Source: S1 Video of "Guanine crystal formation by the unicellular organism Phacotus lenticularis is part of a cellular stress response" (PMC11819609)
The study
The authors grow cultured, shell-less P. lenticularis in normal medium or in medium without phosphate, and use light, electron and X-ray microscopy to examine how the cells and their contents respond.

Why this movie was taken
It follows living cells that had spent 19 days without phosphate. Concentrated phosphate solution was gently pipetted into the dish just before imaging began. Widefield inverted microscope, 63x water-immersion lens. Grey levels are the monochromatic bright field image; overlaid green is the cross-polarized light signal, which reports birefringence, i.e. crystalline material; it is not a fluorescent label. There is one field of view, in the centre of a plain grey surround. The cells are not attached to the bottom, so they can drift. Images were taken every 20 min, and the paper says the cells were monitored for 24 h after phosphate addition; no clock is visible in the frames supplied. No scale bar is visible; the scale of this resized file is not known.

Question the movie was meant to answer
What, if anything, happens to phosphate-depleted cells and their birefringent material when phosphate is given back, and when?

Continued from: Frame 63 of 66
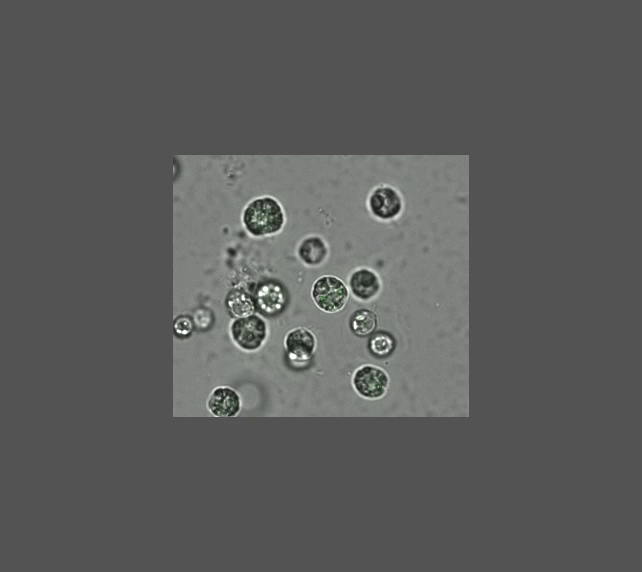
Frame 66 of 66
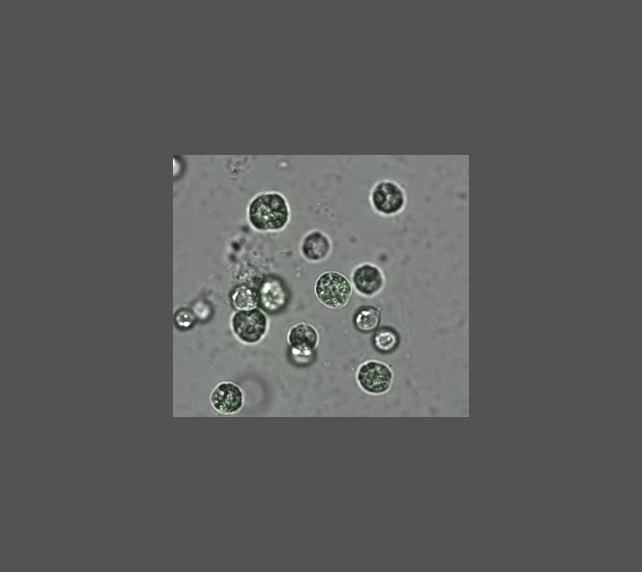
The cells end the movie, at about 21 h 40 min, with recovery still unsynchronised: no further division appears in this last hour, and the right-hand daughters remain side by side, so release stays slow. Two divisions are clear among the original eleven cells, and the central cell's remains uncertain. It now looks oval and defocused, which turning could explain.

Crystals persist. The focal plane has moved back through the undivided cells, and the right-central, lower-right and lower-left cells now show whole-cell birefringence at least as strong as at 4 to 9 h. The upper-left cell lies between half and all of its earlier level as focus varies. The dimming in between was therefore mostly loss of focus, and these undivided cells show no consistent loss of crystals. The lower-central pair's darker daughter now shows distinct birefringent specks, so its earlier lack of signal was not evidence that it inherited few crystals. The right-hand daughters show almost none, but their mother also showed little, so their weak signal is not evidence of use.

Probably each cell had to rebuild its phosphate-dependent molecules before dividing, and their different starting states spread the timing. This movie cannot identify the crystal, and it cannot follow crystal volume through a division.

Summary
Phosphate starvation deprives these algal cells of the phosphate needed for nucleic acids, membranes and ATP, while light-driven carbon fixation can continue for a time. The starved cells began single and rounded, most with birefringent inclusions (frame 1). After refeeding they went through a long lag: all eleven original cells remained undivided at 11 h 20 min (frame 35), while probably rebuilding phosphate-dependent molecules, which this imaging cannot show. In starved Chlorella, too, growth resumes only after a lag once phosphate returns (PMC8700456).

The lower-central cell began to cleave at about 12 h and showed two distinct daughters by 13 h 20 min (frames 37 to 41). The right-hand cell showed two by 14 h 20 min (frame 44). Both divided within a swelling envelope, probably the mother wall, into daughters about three quarters of the mother's width, close to an equal split into two. The central cell pinched at its waist near 16 h and showed two overlapping bodies by 17 h, but only one could be resolved afterwards, so its division is probable and not certain. The other eight cells stayed single. Both clear daughter pairs stayed close together to the end, at 21 h 40 min.

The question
The movie answers this partly. After phosphate returns, at least two and probably three of eleven cells resume division, beginning after roughly 12 h (frames 35, 37, 44 and 52). No untreated dish is shown, so phosphate as the cause is inferred.

Crystals were not cleared. Birefringence rose and fell with focus, but when undivided cells sharpened again at the end, the right-central, lower-right and lower-left cells were at least as strong as at 4 to 9 h (frames 64 to 66). The dimming between about 11 and 20 h was thus mostly optical. Specks also appear in the darker lower-central daughter, so crystals can be inherited. Whether dividing cells use part of their crystals remains open: the right-hand daughters' weak signal is poor evidence, since their mother already showed little. The crystal's chemistry is not reported here.

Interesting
1. Crystal content did not predict division. The crystal-poor right-hand cell divided, while the crystal-rich right-central cell did not. Another internal state, such as cell size, phosphate pools or cell-cycle stage, may set the lag; in Chlamydomonas, cells must reach a minimum size to commit to division (PMC10977881). Confidence is low with so few cells. Single-cell tracking with three-dimensional crystal volume and DNA measurements could test this.

2. The right-hand daughters stayed together for about 7 h after they were first distinct, with a faint, widely expanded envelope traceable until at least 20 h. Release may be a separate, slow step, perhaps limited by wall digestion, mucilage or missing flagella. In Chlamydomonas, hatching needs wall-degrading proteases (PMC11638089). The delay is clear; its cause is not. Wall and mucilage stains, flagellar imaging and never-starved controls would help.

3. Cells that divided came to lie at a different depth. The right-hand daughters, the granular lower-central daughter and the central body all sharpen nearer one focal plane at 20 h, just as undivided neighbours blur (frame 61). Swollen mucilage or envelope may lift them, or their density may change. The right-hand daughters look dark again at that plane, so their paleness elsewhere is mostly optical. Confidence is moderate for the depth difference and low for its cause, since some other bodies share that depth. Z-stacks and density measurements would test it.

